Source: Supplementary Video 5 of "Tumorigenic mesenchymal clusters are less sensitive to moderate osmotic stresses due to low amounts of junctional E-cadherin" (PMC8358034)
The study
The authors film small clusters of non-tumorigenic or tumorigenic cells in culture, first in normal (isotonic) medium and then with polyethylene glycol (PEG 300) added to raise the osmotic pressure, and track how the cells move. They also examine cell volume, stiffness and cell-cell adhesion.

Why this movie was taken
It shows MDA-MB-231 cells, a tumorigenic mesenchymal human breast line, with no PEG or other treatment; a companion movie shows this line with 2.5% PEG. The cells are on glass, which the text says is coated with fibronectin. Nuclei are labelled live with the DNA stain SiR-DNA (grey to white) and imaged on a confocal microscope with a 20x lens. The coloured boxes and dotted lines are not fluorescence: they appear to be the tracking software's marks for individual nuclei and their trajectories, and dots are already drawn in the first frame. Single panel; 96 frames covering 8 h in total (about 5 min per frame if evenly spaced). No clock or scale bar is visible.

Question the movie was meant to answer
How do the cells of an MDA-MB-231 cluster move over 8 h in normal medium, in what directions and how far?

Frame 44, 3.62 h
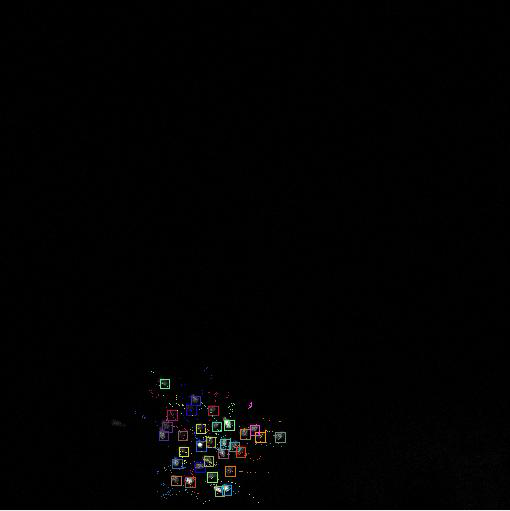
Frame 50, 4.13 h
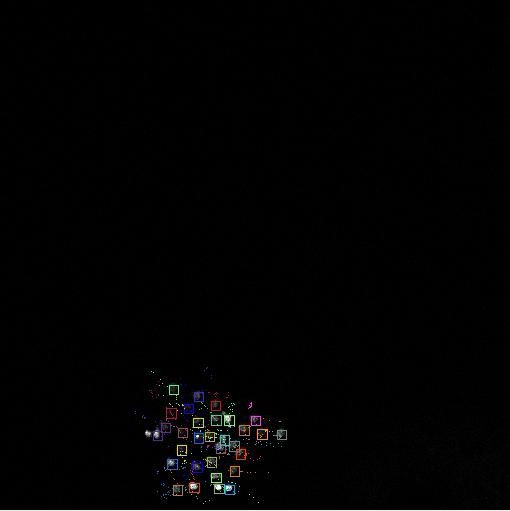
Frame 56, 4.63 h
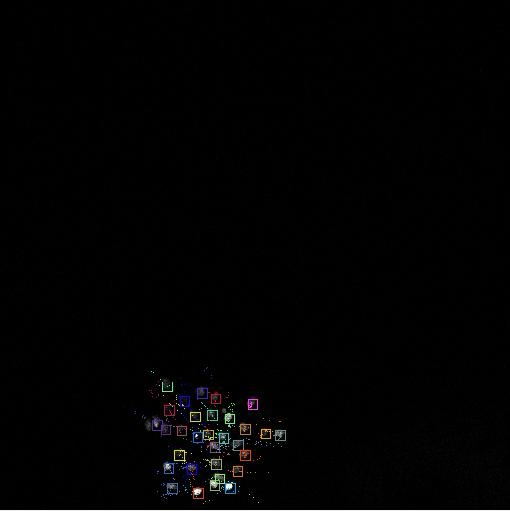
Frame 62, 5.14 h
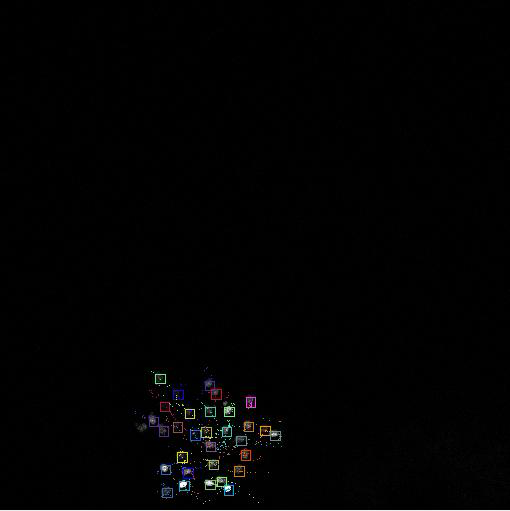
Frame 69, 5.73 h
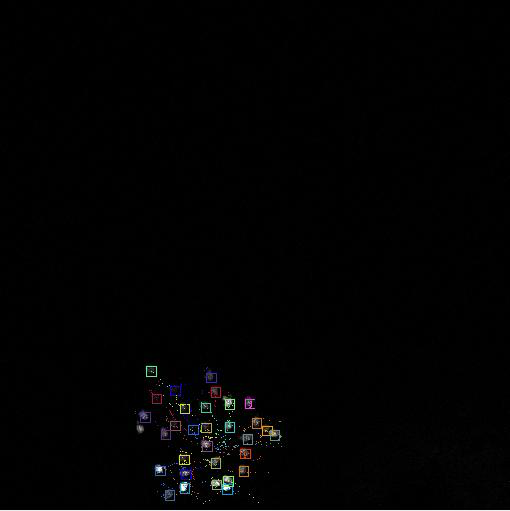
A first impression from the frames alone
Nuclei of both partners brighten and compact when two cells meet, then often dim again after the encounter. In three separate encounters the frames show SiR-DNA signal rising in cells as they come close: two touching edge nuclei become the brightest in the field at 3.6-4.1 h, the recoiling untracked cell and its companion both brighten near 4.04 h, and a neighbour brightens as the untracked cell reaches it at 7.07-7.16 h and dims by 7.24 h. Contact inhibition of locomotion is known to include protrusion collapse and a rise in contractility. A brief contraction that rounds the cell and thickens its nucleus would explain paired, reversible brightening (inference). If real, nuclear brightness could serve as a label-free readout of collisions. At least one isolated cell also brightens, so contact cannot be the only trigger.

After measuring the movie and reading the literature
Nuclei flash bright; contact is not clearly why
Some nuclei in one dispersing breast cancer cell cluster suddenly become brighter, and often smaller, but 31 of 40 such events had no neighbouring nucleus within 12 pixels and most tests found no timing with meetings, so contact is not shown to be the cause, and neither is any other mechanism.

What could not be tested comes first. The movie shows nuclei only, in one display-scaled plane, so cell contact, nuclear height and contractility are not seen, and every cause below is inference.

As this one cluster of MDA-MB-231 cells scatters, single nuclei sometimes become sharply brighter, often smaller, and some fade again. All three cases picked by the first reader show brightening, but none follows the full claimed course of meeting, joint brightening and dimming. The two edge nuclei brighten together as they close to 8 px, then stay bright. At the flank, the untracked cell lurches back and rises from 45 to 146; its companion was already rising at 28 px separation, and a third adjacent nucleus did not respond. In the late case the nucleus doubles in one frame with the supposed partner 33 px away, and has faded when they come close. A lead cell with no close neighbour brightens about five-fold, although its measured area does not shrink.

Across the field, 31 of 40 brightening events had no neighbour within 12 px, the proportion expected by chance. Encounters at 10 px (9) and 12 px (13) show no excess over shuffled times, with paired rises in 1 of 9 and 1 of 13, although a planted 1.2-fold rise is detected at 10 px. One result goes against this. At a looser 15 px cut-off, both partners rose in 4 of 16 encounters (chance 7%, p=0.02, uncorrected), without a change in mean peak or area. Neighbours 10-20 px apart also covary weakly. Shared focus could produce both, but contact through cell processes is not excluded.

Three companion movies show abrupt brightening with no link to neighbour distance. None shows paired rises above chance. The PEG movie has a small mean rise at encounters (p=0.039), but with growing area, which is not compaction.

The best reading, at about even odds, is that single cells retract, round or lift and bring more DNA into the optical section. Its support is modest: 10 of 16 cells took larger steps at such events (p=0.053), and most large steps did not brighten. A brightness gradient and a slow upward trend may explain the edge pair.

The source passages, all five figures and the supplement text do not mention nuclear brightness or collisions. The nearest opened paper describes nuclear recoil and rounding on rear release in 3D pores. On this evidence, nuclear brightness is not a usable readout of collisions.

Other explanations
(a) Contact or process-mediated paired response (about 15%). For: cases 1 and 2; 4 of 16 paired rises at the 15 px cut-off (p=0.02); weak covariation of neighbours 10-20 px apart (r=0.14 and 0.12, about 2.3-2.7 SD above shift null); cell bodies extend beyond nuclei. Against: no effect at 10 or 12 px, no area change at 15 px, no dependence on neighbour distance, wrong order in case 3, lead cell isolated.
(b) Field position, local focus, tilt or illumination (about 22%). For: peak against image y 0.44, within tracks 0.21; edge pair lies at the bright bottom edge; field median climbs from 52 (f56) to about 130; local focus would also give neighbour covariation. Against: it does not readily double one nucleus in a frame while the field is flat.
(c) Mitosis, death or dye/light stress (about 13%). For: SiR-Hoechst causes DNA damage and G2 arrest (PMC5962532), and some late nuclei saturate for long periods. Against: the three reversible cases show no visible division or fragmentation; not tested with markers.
(d) Splice, display or overlay artefact: unlikely.

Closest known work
Nearest opened: PMC6627020 (passages). In HT1080 cells in 3D pores, rear release is connected to rapid forward pushing and rounding (recoil) of the nucleus. Same: a speed burst with nuclear rounding in a single cell. Different: 3D confinement, no dye brightness, no collisions; it lists dependence on rear detachment as open. Left as new here: only that SiR-DNA nuclei on flat glass can brighten abruptly and reversibly, sometimes with a lurch, which is a small descriptive addition.
PMC10165398 (opened, passages): partial loss of adhesion rounds interphase HeLa cells by actomyosin, with nuclear height measured; a contact-free route to rounding, but enzymatic and with no nuclear brightness course.
PMC5962532 (opened, passages): SiR-Hoechst DNA damage and G2 arrest; bears on the stress rival.
Abstract openings only, not opened: PMC4398973, PMC5988567, PMC3773336 (contact inhibition of locomotion) and PMC11574006 (chromatin compaction in confined migration).

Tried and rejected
Contact-locked brightening: no support from neighbour distance, event census or shuffled encounters at 10 and 12 px, with planted rises as positive control; the 15 px paired test went the other way and is reported. Nuclear shrinkage at encounters: none at any of three cut-offs in this movie. Lurching as a general trigger: not established. Field-wide focus or display jumps at the event frames: excluded. Synchrony below 10 px (r=0.25) was not used because measurement discs overlap. Cases 2 and 3 were missing from the automatic encounter list because tracks broke or stayed apart, and were read from frame-by-frame detections. A check failed on a code error and was rerun as a check.

